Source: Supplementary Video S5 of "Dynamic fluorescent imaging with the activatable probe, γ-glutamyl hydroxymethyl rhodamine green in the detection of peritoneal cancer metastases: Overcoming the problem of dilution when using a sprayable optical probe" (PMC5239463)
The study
The authors spray an activatable dye, gGlu-HMRG, at several concentrations (2.5 to 100 µM) onto tissue from nude mice carrying peritoneal implants of the human ovarian cancer line SHIN3-DsRed, and follow green fluorescence over time. The dye becomes green fluorescent (HMRG) when cut by the cell-surface enzyme γ-glutamyltranspeptidase (GGT), which SHIN3 cells express highly. Tissue autofluorescence can also appear green.

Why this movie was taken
It belongs to the concentration series, probably 100 µM, the highest. Small bowel, its mesentery and any tumour implants were removed together, laid on a non-fluorescent plate and sprayed with 100 µl of dye. Single panel, unprocessed green images (excitation 450–490 nm, emission 511–551 nm, 50 ms exposure) from a portable camera. The red DsRed signal, used separately to locate tumour, is not shown. One image every 30 s from 0 to 30 min after spraying; 61 frames. No scale bar or printed clock.

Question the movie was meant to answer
How does green fluorescence change over time in the different parts of the specimen after spraying?

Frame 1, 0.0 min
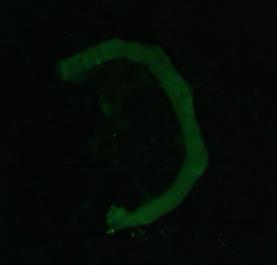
The specimen is a loop of mouse small bowel with its fan of mesentery, on which SHIN3 ovarian cancer cells may have seeded deposits. Mesentery is a thin mesothelium-covered sheet carrying vessels, lymphatics and fat, and from other work it is a favoured site for peritoneal implants. GGT on the cell surface normally removes the γ-glutamyl group from extracellular glutathione. Here it should do the same to gGlu-HMRG, opening the quenched probe into fluorescent HMRG, which is known to enter cells and collect largely in lysosomes. The spray therefore asks where GGT meets the dye, and how fast. Bowel is not a neutral background: its epithelial brush border also carries GGT, but it faces the lumen, shielded from the spray by serosa and muscle except at the cut ends.

At time zero little cleavage is evident. The bowel wall already glows dimly and fairly evenly along its length, most likely autofluorescence from the wall or its contents, though a trace of immediate signal from the concentrated dye cannot be excluded. The mesentery is nearly dark apart from a faint patch and a few specks, which cannot be called tumour without DsRed. One cut end is ragged, perhaps exposed mucosa, with specks beside it that are probably spilled contents.

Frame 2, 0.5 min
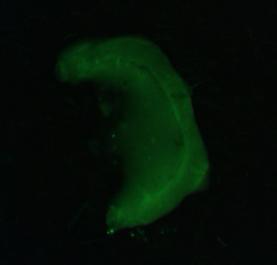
The dye has now reached the tissue, and most of the new signal probably comes from the liquid itself, not from cells. Within 30 s a smooth, diffuse glow with rounded edges covers the bowel and the adjoining mesentery and spills slightly past the outer bowel wall, as a pool held by surface tension would. At 100 µM, slight residual fluorescence of uncleaved gGlu-HMRG, or a trace of free HMRG, could light such a layer. GGT on cells or shed into the fluid may already contribute, but cleavage bound to tissue should look patchier. The bowel wall itself has brightened little, so its time-zero glow now looks more like autofluorescence from before the dye arrived.

A brighter line follows the mesenteric border of the bowel, where fluid would collect in the groove; early cleavage there is possible but unproven. The mesentery farther from the bowel stays dark and its faint patch is unchanged, so no focus yet stands out as tumour.

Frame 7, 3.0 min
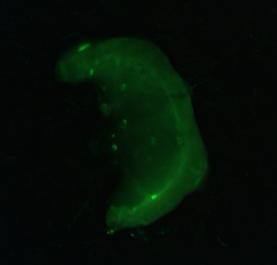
Discrete sites on the specimen have begun to turn the probe over, and their signal now stands out from the liquid film. A streak near one end of the bowel appears by 1 min. A focus on the mesenteric border near the other end sharpens from about 1.5 min, and several small foci toward the free edge of the mesentery follow, mostly from 2 min. Each keeps brightening in place, as expected if GGT there cleaves gGlu-HMRG and cells retain the HMRG. Small SHIN3 deposits are the likeliest source, but DsRed is needed to confirm it; glare from wet surfaces could contribute to the sharpest streak.

Meanwhile the diffuse glow over the mesentery fades, supporting the pooled-liquid reading; the fluid is probably draining or spreading. The bowel wall hardly changes, and the specks beside the cut end do not brighten, so wetting alone is not enough. The mesentery's original faint patch rises only slightly, leaving its identity open.

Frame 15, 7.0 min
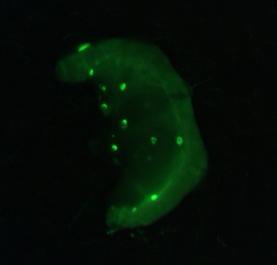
GGT at the discrete foci is probably still turning over gGlu-HMRG, and fluorescent HMRG is accumulating faster than it escapes. The foci along the free edge of the mesentery brighten steadily in place, and two that were barely visible at 3 min, one in mid-mesentery and one at its bowel border, become distinct. The mesentery's original faint patch now declares itself: one side of it lights up as a bright crescent, so it probably holds GGT-bearing cells that were visible before spraying by their own weak autofluorescence. Staggered brightening could reflect differences in GGT-bearing cell number, depth or dye access. As the surrounding sheet darkens further and the bowel wall stays dim, contrast comes from both local activation and loss of the liquid background.

The focus at the bowel border forms a ring, and several others are crescents or uneven. If these are SHIN3 nodules, as seems likely, the dye may be activated mainly in their outer cell layers before it reaches the core, though nodule curvature or a less active centre could look similar. One tiny speck at the free edge does not join the rise, so not every early speck was an activating deposit.

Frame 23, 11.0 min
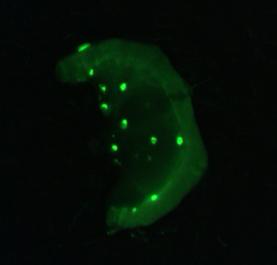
The foci with a late start are now catching up, and the fill of the ring suggests that its darker centre was delayed rather than devoid of GGT activity. At the bowel border, the ring brightens throughout and its centre fills progressively, leaving only a slight dip by 11 min. The mid-mesentery focus roughly doubles its signal above the sheet, and the crescents along the free edge also brighten and become fuller in place. If these are SHIN3 nodules, intact gGlu-HMRG is probably diffusing inward and being cleaved there, or HMRG made at the rim is spreading inward; a few minutes is plausible for a small molecule crossing a few hundred micrometres. Blur from the brightening rim could also mask the dip.

The early focus on the mesenteric border and the sharp streak hardly change, through local probe depletion, balanced loss of HMRG, near-saturation in the focus or, for the streak, a fluid film that has stopped growing. Most of the bowel wall still shows no rise. A faint new signal begins at the mesenteric edge beside the smooth cut end, however, where tumour cells or mucosal GGT exposed by the cut could be meeting the dye.

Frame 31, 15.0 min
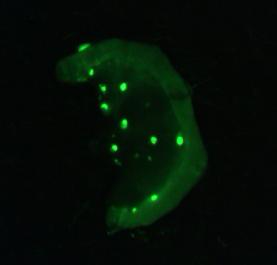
GGT at the late foci is still producing HMRG faster than it is lost, but the system as a whole is slowing. The mid-mesentery focus gains most, changing gradually from a notched, uneven patch to a nearly filled spot, while the dimmer half of an elongated focus near the free edge also brightens. The bowel-border focus loses its remaining central dip. This fits continued inward spread of probe or product, though near-saturated pixels could now hide internal differences.

One free-edge focus remains a crescent, so delay alone may not explain every uneven shape; its dim side may hold fewer GGT-bearing cells or lie deeper. Two faint specks in the lower mesentery become clearer, and their signal rises above a sheet that is itself darkening, as expected of very small SHIN3 deposits with little enzyme or poor dye access.

The early mesenteric-border focus stays on its plateau. Most of the bowel wall shows no rise after 15 min of exposure, consistent with its GGT being largely shielded within the lumen. The exception is the patch beside the smooth cut end, which roughly doubles in strength and becomes visible; it could be tumour, or brush-border GGT that the cut has opened to the dye.

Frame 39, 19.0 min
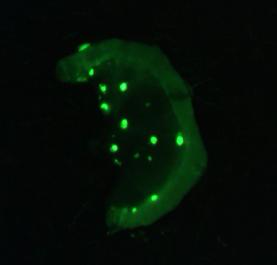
GGT is still supplying HMRG across much of the specimen, and proportionally the gains are largest where signal was low. Two faint specks in the lower mesentery about double their signal above the sheet, and a third, nearer mid-mesentery, becomes just visible. Their own signal rises, so darkening of the sheet around them cannot be the whole explanation. They may be tiny SHIN3 clusters with few GGT-bearing cells, or deposits the dye reaches poorly; without DsRed, a weakly active normal structure remains possible.

Most bright foci also keep rising, by roughly 10 to 25%. The dimmer half of the elongated focus fills, the persistent crescent broadens toward its dim side, and the bowel-border focus grows a narrow extension along the bowel. Part of that unevenness was therefore delay. Saturation now hides some of the gain. The foci stay in place, as expected if most HMRG remains in or near the cells that made it, but a weak glow begins to extend onto the bowel wall beside the bowel-border focus, through leaking HMRG or scattered light.

Two early signals have turned downward: the streak on the outer bowel wall, and very slightly the first focus on the mesenteric border. The patch beside the smooth cut end strengthens, while the rest of the wall shows no clear rise.

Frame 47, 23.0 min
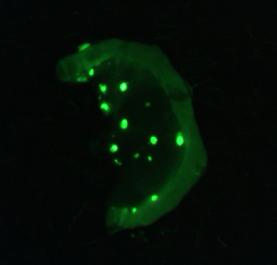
GGT continues to turn over probe, and the weak sites are now gaining fastest in proportion. The small lower-mesentery specks and the mid-mesentery one rise by half or more in 4 min, in place, as low-GGT or poorly reached SHIN3 clusters might. The bright foci gain about 10 to 20%. The persistent crescent near the free edge fills toward its dim side, and the narrow extension of the bowel-border focus brightens. This filling favours delayed access or slower turnover over a complete lack of enzyme, though HMRG spreading from the bright side would look similar.

The sharp streak on the outer bowel wall dims and flattens. Dye in a draining or drying fluid film could do this, but so could a thin surface deposit losing its HMRG. The first focus on the mesenteric border also loses a little signal, so fading is not peculiar to the streak. In cultured SHIN3 cells, gGlu-HMRG fluorescence falls by more than half within 10 min of removing the probe (PMC5503628), so a site that has used up its local dye should fade.

The patch beside the smooth cut end brightens by about half, and the adjoining mesenteric margin of the bowel slowly joins it. Most of the bowel wall still shows no rise, so the contrast persists.

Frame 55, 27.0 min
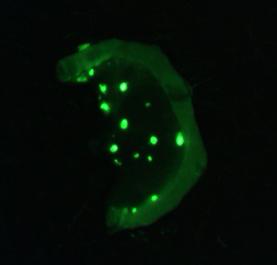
HMRG production is slowing but has not levelled off, because the foci are still gaining at different rates. The small lower-mesentery and mid-mesentery specks rise by another third to half over 4 min, so intact gGlu-HMRG is probably still reaching GGT there. Most bright foci gain only about 4 to 13%, with saturation hiding part of this. The narrow extension of the bowel-border focus continues to fill, making that focus a fuller teardrop, and the glow on the adjoining wall strengthens slightly.

The foci hold their positions, which fits HMRG staying mostly in or near the SHIN3 cells that made it, probably in lysosomes. Their persistence does not show firm trapping, since SHIN3 cells in culture lose this signal quickly once the probe is removed (PMC5503628); continued production is probably covering the loss.

The streak on the outer bowel wall fades further, as a drying film or a site losing HMRG would. The first mesenteric-border focus declines very slightly too. The patch beside the smooth cut end gains about a quarter, and the mesenteric margin next to it brightens with it, while the rest of the bowel wall does not rise.

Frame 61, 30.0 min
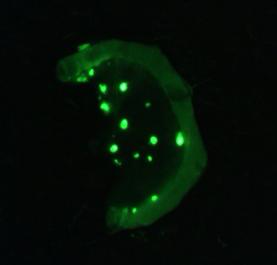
The system is approaching a plateau but has not reached it. Over the last 3 min most bright foci gain only about 3 to 8%, partly hidden by saturation, whereas the small mesenteric specks still rise by roughly 10 to 30%. GGT there is probably still finding intact gGlu-HMRG, or has too little activity to have used up its supply. Lysosomal retention in SHIN3 cells probably helps to keep the signal local, but a brightness held by continued production would look the same. The excised tissue also has no blood flow to carry HMRG away, so persistence here does not prove strong retention in a living animal.

The first focus to light, on the mesenteric border, instead dims and shrinks: it is now clearly below its peak of about 11 to 15 min. Loss of HMRG after local probe runs out is the likeliest reason, though thinning of the fluid around it or bleaching could contribute. The streak on the outer bowel wall has almost stopped fading.

The patch beside the smooth cut end and its adjoining margin continue to brighten. Most of the bowel wall still shows no clear rise after 30 min, so contrast rests on local activation against steady, probably autofluorescent bowel and dark mesentery. That all the foci are tumour still needs the DsRed image.

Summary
The tissue itself decides where the sprayed probe lights up. GGT on cell surfaces cuts gGlu-HMRG into fluorescent HMRG, which enters cells and collects in lysosomes (PMC6267600). At 0 min the bowel already glowed dimly, probably from autofluorescence, and the mesentery was nearly dark. By 0.5 min a smooth sheen covered both, mostly dye-laden fluid, and it faded throughout the movie.

Foci in the mesentery and along its bowel border emerged from about 1.5 min and were distinct by 7 min. Several, probably SHIN3 nodules, lit first at a rim or one side and filled by 11–23 min, as expected if probe or product spreads inward. Most then kept rising, ever more slowly, to 30 min while holding their positions. Small specks started late and rose fastest in proportion at the end. The first focus to light peaked at about 11–15 min and then dimmed by roughly a sixth. A patch beside the smooth cut end of the bowel and its adjoining margin brightened from about 9–11 min; most bowel wall never clearly rose.

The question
The movie answers this partly. It clearly shows where and when signal changes: a diffuse film, strongest at 0.5–3 min, about ten bright foci by 15 min, and weaker specks still rising at 30 min. Most bowel wall stays near its starting level, and the mesentery between foci darkens to a third of its early glow. Contrast is already strong at 15 min, through local activation and loss of the film.

The lower-dose movies support two readings. The early film is barely visible at 2.5–5 µM and about a fifth as strong at 20 µM as here, so it follows the dye. The bowel glow at 0 min does not follow dose, as autofluorescence should not. Foci also appear there and mostly keep rising to 30 min. Each dose has its own specimen, so differences in speed cannot be assigned to dose alone.

This movie cannot show that every focus is tumour, because DsRed is absent. Nor can it prove GGT dependence without an inhibitor, or give the true plateau of saturated foci.

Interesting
1. Several foci lit unevenly and filled later; the bowel-border ring closed mostly between 7 and 11 min. Delayed penetration is plausible (moderate confidence), but uneven GGT, nodule curvature or blur could contribute. Unsaturated confocal imaging of sectioned nodules at fixed times, with GGT staining, would separate these.

2. The smallest mesenteric specks were slowest, clear only at 15–30 min. Diffusion alone should favour small deposits, so they may have fewer GGT-bearing cells, less enzyme per cell or a covering layer such as mesothelium. The delay is clear; the cause is uncertain, since small sources also look dim at this resolution. DsRed, GGT and mesothelial staining of the same specks would help.

3. Persistence may depend on supply more than on trapping. SHIN3 cells in culture lose over half their signal within 10 min of probe removal (PMC5503628), and here the earliest focus faded while later ones still gained (moderate confidence). Rinsing off the dye at 10 min and following unsaturated foci would test this.

4. The patch beside the smooth cut end and the adjoining margin brightened. The folds near the ragged end also rose modestly, but its torn rim did not. These could be tumour, or brush-border GGT exposed or leaked at the cut (low confidence). Histology, tied-off bowel ends and a GGT inhibitor would test this.

